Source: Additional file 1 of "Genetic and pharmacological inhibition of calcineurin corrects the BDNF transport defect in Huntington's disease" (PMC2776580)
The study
The authors film vesicles carrying the neurotrophin BDNF in cultured rodent cortical neurons with normal or disease-type (long polyglutamine) huntingtin, and test what inhibiting the phosphatase calcineurin, by drug or siRNA, does to their transport.

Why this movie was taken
It compares drug and vehicle in live primary rat embryonic cortical neurons expressing the first 480 amino acids of huntingtin with 68 glutamines (480-68Q, mutant). BDNF-mCherry marks the vesicles, which appear as dark spots on a light background. The upper pair of strips is a neurite treated with DMSO (vehicle); the lower pair is one treated with 1 µM FK506, a calcineurin inhibitor, for 30 min. In each pair the upper strip is the image; the black strip below shows 6 randomly chosen vesicles tracked in ImageJ, drawn as white dots. One image per second for 2 min (clock 0 to 120 s), 300 ms acquisition. Scale bar 5 µm.

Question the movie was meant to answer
How do BDNF vesicles behave in neurites of neurons with mutant huntingtin, and does their movement differ between FK506 and vehicle?

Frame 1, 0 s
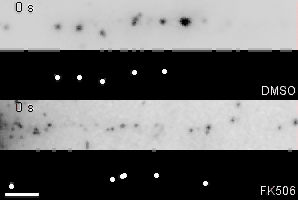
These cortical neurons package BDNF into secretory vesicles, which motors haul along microtubules: kinesin usually outward, dynein-dynactin usually back toward the soma. In other work, huntingtin acts as a scaffold, with HAP1 and the dynactin subunit p150Glued, linking vesicles to these motors. An expanded polyglutamine tract weakens this transport, starving striatal targets of cortical BDNF. Akt phosphorylates huntingtin at serine 421, favouring kinesin recruitment and outward travel, and calcineurin removes that phosphate. The 480-68Q fragment contains this site, so FK506, which blocks calcineurin through FKBP12, tests whether preserving phosphorylation alters cargo movement despite the mutation.

At time zero, both neurites already hold BDNF-mCherry cargo, so packaging and entry into the processes have occurred in each. The vehicle neurite carries a few well-separated puncta, one so large and intense that it is probably a cluster or a larger BDNF-containing organelle. The FK506 neurite carries more numerous, smaller puncta, crowded at one end where the diffuse signal rises, perhaps nearer the soma. These differences may reflect expression, neurite region or display contrast rather than the drug. A single frame cannot separate moving from stalled vesicles; the tracked dots only mark starting positions, and neurite polarity is not labelled.

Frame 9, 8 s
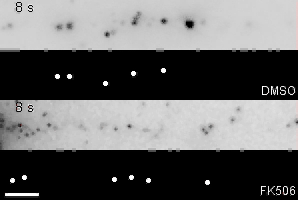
Motors are now hauling BDNF vesicles in both neurites, but the fastest runs over these 8 s are in the FK506-treated one. There, one faint tracked vesicle covers roughly 12 µm toward the crowded end by 5 s, about 2.3 µm/s, overlapping other cargo midway, where exchange is possible. That speed fits sustained microtubule transport, not diffusion. It then appears to slow to about 1 µm/s, nearing the edge of the crowd by 8 s; its track leaps farther in, but onto sites already occupied, so I would not count that part. Another leaves a cluster the opposite way, travelling about 2.5 µm in 4 s, so this neurite supports bidirectional traffic. If the crowded end is somatic, the fast run is probably dynein-driven. Farther along, one punctum approaches a pair, briefly overlaps it, then resolves again, suggesting crowding rather than fusion.

In the vehicle neurite, a faint untracked vesicle beyond the large punctum moves about 3 µm at 0.4 µm/s, and one tracked vesicle creeps about 1.5 µm toward its neighbour. Most others barely shift, as if paused or weakly engaged with motors. This matches the idea that calcineurin inhibition aids transport, but a few vesicles in two neurites cannot establish it.

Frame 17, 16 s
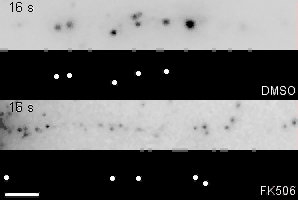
In the FK506-treated neurite, a motor team now carries a tracked BDNF vesicle away from the crowded end. After barely moving for about a second, the vesicle travels some 9 µm, averaging about 1.5 µm/s, then slows beside a cluster. It overlaps a nearly stationary vesicle and continues, so that neighbour does not block the route; they may use different microtubules. An untracked vesicle leaves the same cluster in the same direction, moving about 2 µm. If the crowded end is somatic, these runs are probably kinesin-driven, as expected if FK506 preserves huntingtin S421 phosphorylation. The earlier inward vesicle can no longer be told apart from the crowded cargo.

The vehicle neurite is not immobile. At one end of the filmed segment two overlapping vesicles part in opposite directions: one leaves the field by about 12 s while the fainter travels about 1.5 µm in 5 s. Elsewhere one vesicle creeps about 1 µm, and a punctum resolves into separate vesicles that part by less than 1 µm. The large punctum stays put. Such short moves suggest brief motor engagement or tethering, though slow motion of the neurite itself could contribute. The contrast persists, but still rests on two neurites.

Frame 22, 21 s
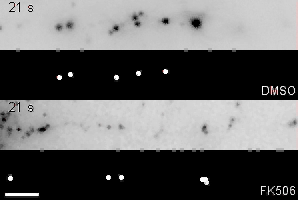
Motors in the FK506-treated neurite are moving BDNF vesicles in short, fast bursts in both directions. The tracked vesicle that stayed nearly still as the earlier runner passed covers about 2.3 µm toward the crowded end within roughly one second, then stops on or beside another vesicle. In the same second, the outward runner closes the last 1.3 µm to its cluster and then lingers there. Near the crowded end, an intense untracked spot appears to advance about 5 µm outward in 2 s before halting among others, though overlap makes its identity uncertain. Stops at occupied sites suggest crowding or shared docking places, and FK506 has not abolished pausing.

The vehicle vesicles creep. The large punctum, static earlier, now drifts about 0.9 µm over 5 s while its neighbour barely shifts, so whole-neurite drift is unlikely. A tracked vesicle moves about 0.8 µm, separating from a fainter companion. Motors probably still engage these cargoes, but without sustained runs.

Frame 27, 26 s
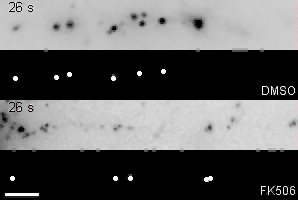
Motors in the vehicle neurite now produce a directed run. A BDNF vesicle enters from one end of the filmed segment, becomes the sixth tracked cargo, and moves about 2.3 µm in 5 s, nearly stalling around 23–24 s before speeding up to roughly 0.7 µm/s. A neurite expressing mutant huntingtin can therefore still transport BDNF; how far the mutation slows it cannot be judged without a normal-huntingtin neurite. The resident vesicles shift at most about 0.7 µm, some in opposite directions, so whole-neurite drift cannot explain their movement.

In the FK506 neurite, the intense untracked spot that seemed to go outward appears to reverse, returning about 3 µm toward the crowded end, some 2 µm of it within one second, then pausing. Such a switch would fit opposing motors on one cargo, though overlap leaves its identity uncertain. Two tracked mid-neurite vesicles linger until about 23 s, then advance 1.0–1.3 µm outward, the leading one first. FK506 thus coexists with both travel directions and with pauses.

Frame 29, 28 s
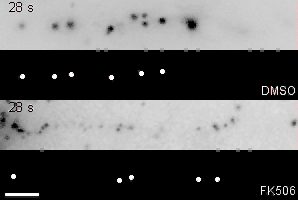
Motors in the FK506-treated neurite pull two overlapping BDNF vesicles apart: over 2 s one moves about 1.2 µm toward the crowded end and the other about 1 µm away, widening their gap from 0.5 to nearly 3 µm. They were therefore separate cargoes sharing a stopping place, not fused, and opposite motions at one site fit different motors winning on each vesicle rather than local drift. A mid-neurite vesicle also advances about 0.6 µm outward while its leader barely moves. Near the crowded end, the intense spot resolves into two, one about 1 µm farther inward, so the reversal I inferred for it may have involved more than one vesicle.

The vehicle neurite is also transporting: its sixth tracked vesicle continues at about 0.5 µm/s, while the large punctum moves about 1 µm the opposite way, mostly in the first second. Cargo speeds are thus similar in both neurites here, and long FK506 runs are intermittent.

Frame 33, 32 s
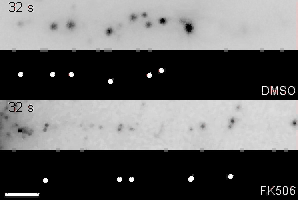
Motors in the FK506-treated neurite again separate BDNF vesicles that share a stopping place, sending them opposite ways. Two overlapping cargoes resolve by 29 s. One slides about 1.9 µm toward the crowded end at a steady 0.6 µm/s or so, slowing after 31 s, while the tracked one holds until 29 s, steps about 1.3 µm away within a second, then slows beside other vesicles. The steady glide of one and the sudden step of the other suggest separately engaged motors. A tracked neighbour drifts about 1 µm inward and the mid-neurite pair stays put. FK506 thus leaves the stop-and-go pattern and both directions intact. Near the crowded end, one track jumps 4.4 µm in the last second, but a punctum already occupied its new site, so that run is doubtful.

In the vehicle neurite, the sixth vesicle's run ends: after advancing under 0.5 µm it slips back, suggesting motor disengagement or a brief reversal. Another tracked vesicle moves roughly 0.6 µm. The large punctum shifts about 0.7 µm, partly across the neurite, drawing away from a faint companion and strengthening the idea that it was a cluster.

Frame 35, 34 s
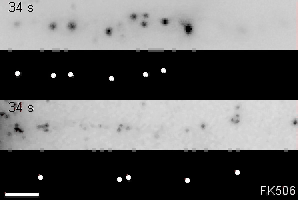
Motors in the FK506-treated neurite keep sorting clustered BDNF vesicles by short steps. In the cluster farther from the crowded end, an intense spot beside a fainter one elongates by 33 s, and three puncta are distinct by 34 s, so at least two cargoes had overlapped there. The tracked one advances about 1.2 µm outward, mostly in the last second, while two mid-neurite vesicles slip about 0.5 µm inward. Near the crowded end, a track steps about 1 µm inward in the last second, but its original pair remains in place. An untracked vesicle leaving the crowd probably arrived beside the pair, and the track may have switched to it.

In the vehicle neurite, two neighbours part by about 1 µm, almost all in the first second, then pause. The sixth vesicle retreats another 0.5 µm, favouring a slow reversal over simple detachment, though passive drift remains possible. Neither neurite shows a long run here, so a drug difference is not evident in this interval.

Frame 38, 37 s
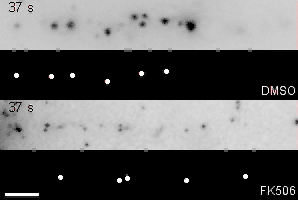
Motors in the FK506-treated neurite carry a BDNF vesicle through an occupied stopping place and onward. The tracked vesicle beside the pair near the crowded end merges with it by 35 s and lingers, then a faint punctum emerges on the far side, covering about 1.7 µm in the last second. The total is nearly 3 µm outward, while the pair remains. This favours passage of the vesicle that left the crowd, though overlap could hide an exchange, and supports reading the earlier inward step as a tracking switch.

The distant cluster also disperses. Its brightest cargo moves about 2 µm sideways, overlapping a neighbour on the way, perhaps along a branch or crossing microtubule. The tracked spot loses most of its signal within one second, so the track probably passed from that departing cargo to a much fainter vesicle, which edges outward about 1.2 µm. The mid-neurite vesicles essentially pause.

In the vehicle neurite, the large punctum creeps about 0.6 µm away from its faint companion, now clearly separate. The sixth vesicle's retreat stops. Other shifts are too small and inconsistent with their tracks to count as transport.

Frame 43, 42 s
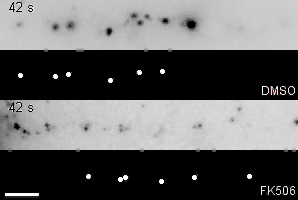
Motors in the FK506-treated neurite sustain an outward run: the vesicle that passed the pair near the crowded end travels another 4 µm at roughly 0.8 µm/s, slowing only briefly, then joins an occupied stopping place. A second vesicle reaches the same site from the side, crossing about 2 µm in 3 s, probably along a crossing process or microtubule. The brighter spot there by 42 s therefore reflects converging cargo, possibly at a microtubule junction, rather than new BDNF synthesis.

Another faint vesicle leaves the crowded end, stepping outward about 0.5 µm/s. Farther out, a vesicle advances 1.2 µm and closes most of its gap to a neighbour. A track splits from the mid-neurite vesicles there and shifts 4 µm inward, but it picks up a faint vesicle already coming from the other side: that one moves about 2.5 µm outward by 40 s, then returns as far by 42 s, probably one cargo reversing, though its endpoints lie on faint stationary signal.

In the vehicle neurite, tracked vesicles move less than about 0.5 µm, consistent with pausing or tethering. The contrast thus returns, though still from two neurites.

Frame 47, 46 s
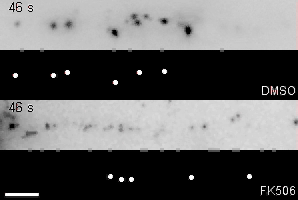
Motors in the FK506-treated neurite move one BDNF cargo both ways within seconds. Near the crowded end, the intense spot jumps about 1.7 µm outward by 43 s, pauses among other vesicles, then returns over 2 µm, mostly in the last second. Its original site empties and is not refilled, strengthening the case for reversal by one cargo, perhaps as kinesin and dynein alternate, though overlap at the turning point could hide an exchange.

The tracked outward runner leaves the shared stopping place, covering about 3.2 µm with its fastest step between 44 and 45 s, while other cargo stays behind. That site therefore held the runner only briefly. A vesicle ahead advances 0.9 µm, and a distant pair separates in opposite directions. One faint tracked vesicle is lost by 46 s.

In the vehicle neurite, the large punctum slides about 1 µm, mostly across the neurite, and another vesicle advances 0.8 µm along it; most others barely shift. These modest moves show motility without a sustained run.

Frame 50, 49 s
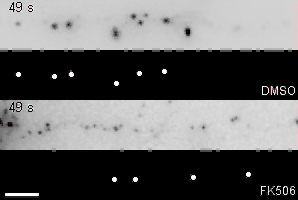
Motors in the FK506-treated neurite now bring BDNF vesicles together from opposite directions. A tracked vesicle, probably the recent outward runner, advances only about 0.7 µm, while its neighbour slips out of a stacked pair and travels about 0.9 µm inward. They overlap by 48 s and stay together, as the neighbour's former partner holds its place. Opposite motion this close together argues against neurite drift; overlap alone does not show fusion. The tracked vesicle ahead pauses for 2 s, then steps about 0.6 µm outward.

Near the crowded end, an elongated streak resolves into separate vesicles. The leading one moves outward at about 0.6 µm/s, while a faint vesicle ahead closes about 1 µm inward onto the pair, mostly in the last second.

In the vehicle neurite, one clustered vesicle shifts about 0.5 µm and the rest essentially pause; two tracks step farther than their puncta, so I would not count those as transport. FK506 cargo is busier here, but moves in short, bidirectional steps rather than long runs.

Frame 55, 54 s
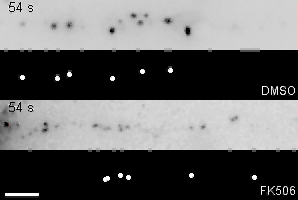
Motors in the FK506-treated neurite turn one BDNF vesicle around. The tracked cargo ahead of the central cluster advances another 0.6 µm or so outward by 50 s, pauses, then travels about 1.7 µm inward over 2 s and stops beside the cluster. Its isolated path makes this the clearest single-cargo reversal so far, as expected if opposing motors stay bound to one vesicle. Two other vesicles nearer the crowded end merge into one brighter spot by 51 s, and another joins the pair. Two tracks finish at a site already occupied; it broadens, so an arrival is plausible, but I would not count a run.

In the vehicle neurite, a large tracked punctum becomes compact and sheds a faint companion, their gap widening by about 1 µm in the last second, to nearly 2 µm. That punctum therefore probably held separate vesicles. A faint vesicle advances 0.6 µm while the rest pause. FK506 cargo still moves more, but its outward bias is not evident here.

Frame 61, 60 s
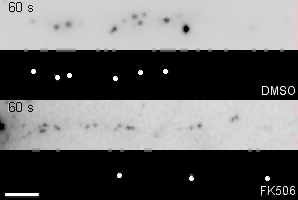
Motors in the FK506-treated neurite resume fast inward transport after a run of short steps. A tracked BDNF vesicle leaves its shared stopping place and overlaps a brighter spot by 55 s. It emerges on the far side and reaches cargo near the pair by 57 s, about 7 µm in 3 s at up to roughly 3 µm/s, probably dynein-driven if the crowded end is somatic. The track then continues to the intense edge spot, but it lands on occupied sites and the site near the pair stays brighter, so the vesicle may have stopped there. The spot it passed resolves into two, which part by nearly 2 µm before closing partway. Meanwhile a faint distant vesicle advances about 2 µm outward, with pauses.

In the vehicle neurite, a faint untracked vesicle beyond the large punctum moves about 2.7 µm in 6 s, including one step of about 1 µm in a second, and a faint tracked vesicle idle until 57 s moves about 1.5 µm toward its neighbours at roughly 0.5 µm/s. Two neighbours draw slightly together, and a compact punctum elongates again. Vehicle motors can still start runs, but slower and shorter here.

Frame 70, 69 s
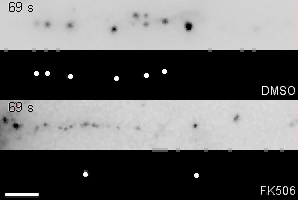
Motors in the FK506-treated neurite run opposing streams of BDNF cargo. Near the crowded end, the leading vesicle and two followers advance about 2 µm outward in loose single file, then slow by 68 s. Meanwhile the central tracked vesicle pauses until 63 s, then moves nearly 5 µm inward at about 0.8 µm/s, overlapping a resident spot that brightens at 66 s. A brighter untracked cargo splits from the next stopping place by 65 s and follows it, covering about 6.6 µm in 4 s; the two seem to meet by 69 s, so identity beyond this is uncertain. Going the other way, a faint vesicle emerges past the mid-neurite pair at 63 s and runs about 4.7 µm outward in 5 s onto a distant spot, which brightens. The distant tracked vesicle goes nearly 4 µm outward before its track ends at the edge, and the mid-neurite pair closes into one spot in the last second. The intense edge cargo fades, then returns by 68 s.

In the vehicle neurite, one vesicle waits until 64 s, then moves 1.3 µm in 4 s and stops, while its neighbour shifts about 0.6 µm the opposite way. Another creeps 0.9 µm. Vehicle transport remains active, but shorter and slower.

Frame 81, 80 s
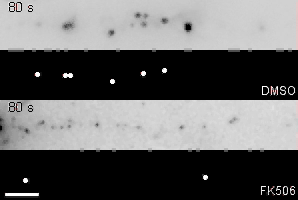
Motors in the FK506-treated neurite sustain inward transport while again splitting overlapping cargo. The central track covers nearly 9 µm toward the crowded end in 11 s, though it may now follow the brighter cargo that met it rather than the original vesicle. It advances at 0.6–0.9 µm/s, moves 2 µm onto resident cargo by 72 s, pauses there until 74 s, then goes off at roughly 1.4 µm/s and slows at another spot by 80 s. A fainter punctum stays where it paused and a new spot appears briefly beyond, which supports passage past a resident vesicle. The intense edge cargo also goes inward about 2 µm by 73 s, so its outward step did not last. The mid-neurite spot resolves into two: one vesicle moves about 2 µm inward, while the tracked one holds until 78 s and then steps about 1.5 µm outward. That pair had overlapped without fusing.

In the vehicle neurite, one vesicle travels about 2.6 µm to a stationary neighbour, fastest at first (about 0.6 µm/s), then creeping until they nearly overlap. Mutant huntingtin still permits directed vehicle runs, but most cargo there remains paused.

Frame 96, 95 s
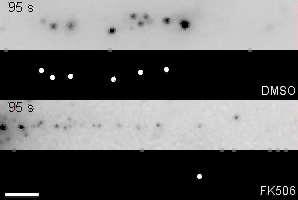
Motors in the FK506-treated neurite send one intense BDNF cargo out of the crowded end and bring it back. It emerges by 85 s, advances about 2.6 µm outward between 88 and 90 s, then turns and travels roughly 4 µm inward by 95 s at nearly 1 µm/s. The edge fades while it is out, supporting reversal by one carrier, probably as kinesin and dynein alternate, though crowding leaves some doubt. Farther out, an untracked vesicle moves about 2.5 µm inward by 85 s, pauses, continues another 1.6 µm, then slips back. The remaining tracked vesicle also retreats about 1 µm between 82 and 85 s, then holds; the other is lost in the crowd by 88 s. FK506 therefore does not enforce outward travel.

In the vehicle neurite, the converged pair overlaps at 82–85 s, then one vesicle leaves, travelling about 2 µm at up to 0.5 µm/s before stalling by 92–95 s. They had not fused, though which vesicle left is uncertain. Other cargo there barely moves.

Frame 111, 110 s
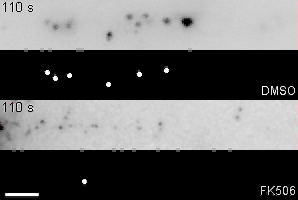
Motors in the FK506-treated neurite launch the longest run so far. The last tracked BDNF vesicle, nearly still until 100 s, then travels about 16 µm toward the crowded end in 10 s. It starts at roughly 1.5 µm/s, reaches nearly 3 µm/s between 102 and 105 s, then slows to a creep by 110 s. Its starting site empties, and resident spots on its route brighten as it passes, supporting a real run although exchange is possible. Such sudden recruitment suggests a paused cargo whose inward motors re-engaged, probably dynein if that end is somatic. A distant spot also resolves into two vesicles by 102 s. The intense cargo near the edge glides back to it by 108 s.

In the vehicle neurite, a faint vesicle advances about 1.5 µm, overlaps its neighbour from about 98 to 104 s, then retreats about 1.6 µm by 107 s before creeping forward again, likely a slow reversal. A clustered vesicle slides about 1 µm away from its neighbours, and another shifts about 0.7 µm, mostly sideways, and elongates. Vehicle cargo still moves, but without a sustained run.

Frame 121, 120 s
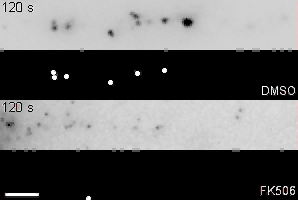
Motors in the FK506-treated neurite finish the filming by carrying BDNF vesicles sideways off the main route. The long runner lingers until about 117 s, then moves roughly 2.5 µm across the neurite, about half of it in one second, probably onto a crossing process or branch. On the other side, two faint vesicles overlap by 113 s, then part as one leaves toward that margin. The intense edge cargo comes out about 2 µm and partly retreats again.

Vehicle motors still start short runs: one untracked vesicle waits until about 115 s, then travels 1.4 µm in roughly 2 s onto its neighbour, and the faint reversing vesicle returns about 0.9 µm.

Over 2 min, all six vehicle tracks remain in view, but only one FK506 track does. FK506 cargo ran farther and faster, with its longest runs toward the crowded end, suggesting greater motility rather than outward bias. This fits calcineurin restraining transport through huntingtin dephosphorylation, but phosphorylation is unmeasured and only two neurites are shown.

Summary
Cortical neurons load BDNF into vesicles that kinesin and dynein carry along microtubules. In other work, huntingtin links these cargoes to motors, and its S421 phosphorylation, which calcineurin removes, favours outward transport.

In the vehicle neurite, most cargo stays paused or creeps. The large punctum ends almost where it began. One vesicle, tracked on entering at about 22 s, gains between 5 and 6 µm from 26 to 120 s in short runs, with stalls and a slip back. Faint untracked vesicles cover about 3 µm in the first 8 s and 2.7 µm at 54–60 s. Motors there remain active but rarely sustain a run.

In the FK506 neurite, one vesicle travels about 12 µm toward the crowded end by 5 s, and another 9 µm away from it by 16 s. Stop-and-go traffic in both directions follows, including about 10 µm outward by one tracked vesicle at 36–48 s, a bright cargo moving 6.6 µm inward at 65–69 s, and a 9 µm inward track between 69 and 80 s. From 100 to 110 s, one vesicle covers about 16 µm inward, and from about 117 s it leaves sideways.

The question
The movie answers this partly. With mutant huntingtin and vehicle, BDNF vesicles mostly pause, shuffle and make slow runs of up to about 3 µm, seldom above 0.7 µm/s. In the FK506 neurite, cargo runs farther and faster, up to 16 µm and nearly 3 µm/s, clearest at 5, 14, 57 and 100–110 s, though pauses and reversals persist. Long runs go both ways, the longest toward the crowded end, so outward bias is not shown.

The difference is visible, but only one neurite per condition is filmed, with no pre-drug recording or normal huntingtin. Neurite identity, region and cargo load could contribute. The study's companion movie of knock-in neurons, again one neurite each, shows a similar contrast: vehicle cargo mostly rests but makes a few multi-micrometre runs, while FK506 cargo makes long runs in both directions. Calcineurin activity and S421 phosphorylation are not measured, so the mechanism remains untested here.

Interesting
1. BDNF cargo in the FK506 neurite repeatedly halts at the same places, notably the pair near the crowded end and the next site outward. Close to that outward site, one vesicle comes in from the side at 37–41 s and another leaves sideways at 117–120 s, so it is probably a crossing or branch point. Reuse is fairly certain; whether cargo stops there for a microtubule junction, docking or simple crowding is not. Microtubule, actin and synaptic markers imaged with the cargo would test this.

2. Single vesicles seem to reverse, most clearly at 49–54 s, and the intense cargo at 88–95 s. Opposing motors may stay bound together; purified dynein and kinesin-3 on one vesicle already produce runs, pauses and reversals [PMC10662051]. I am moderately confident, since crowding can hide exchanges. Sparse photoactivated BDNF, with acute kinesin or dynein inhibition, would help.

3. The longest FK506 runs head toward the crowded end. If that end is somatic, calcineurin inhibition may release dynein-driven transport as well as kinesin-driven transport. In other cortical axons slowed by Mecp2 silencing, FK506 raised S421 phosphorylation and sped BDNF vesicles in both directions [PMC7005633], which makes this plausible. Confidence from this movie is low: polarity is unmarked and runs are few. Filming identified axons before and after FK506, with S421A and S421D huntingtin, would test direction and dependence on phosphorylation.

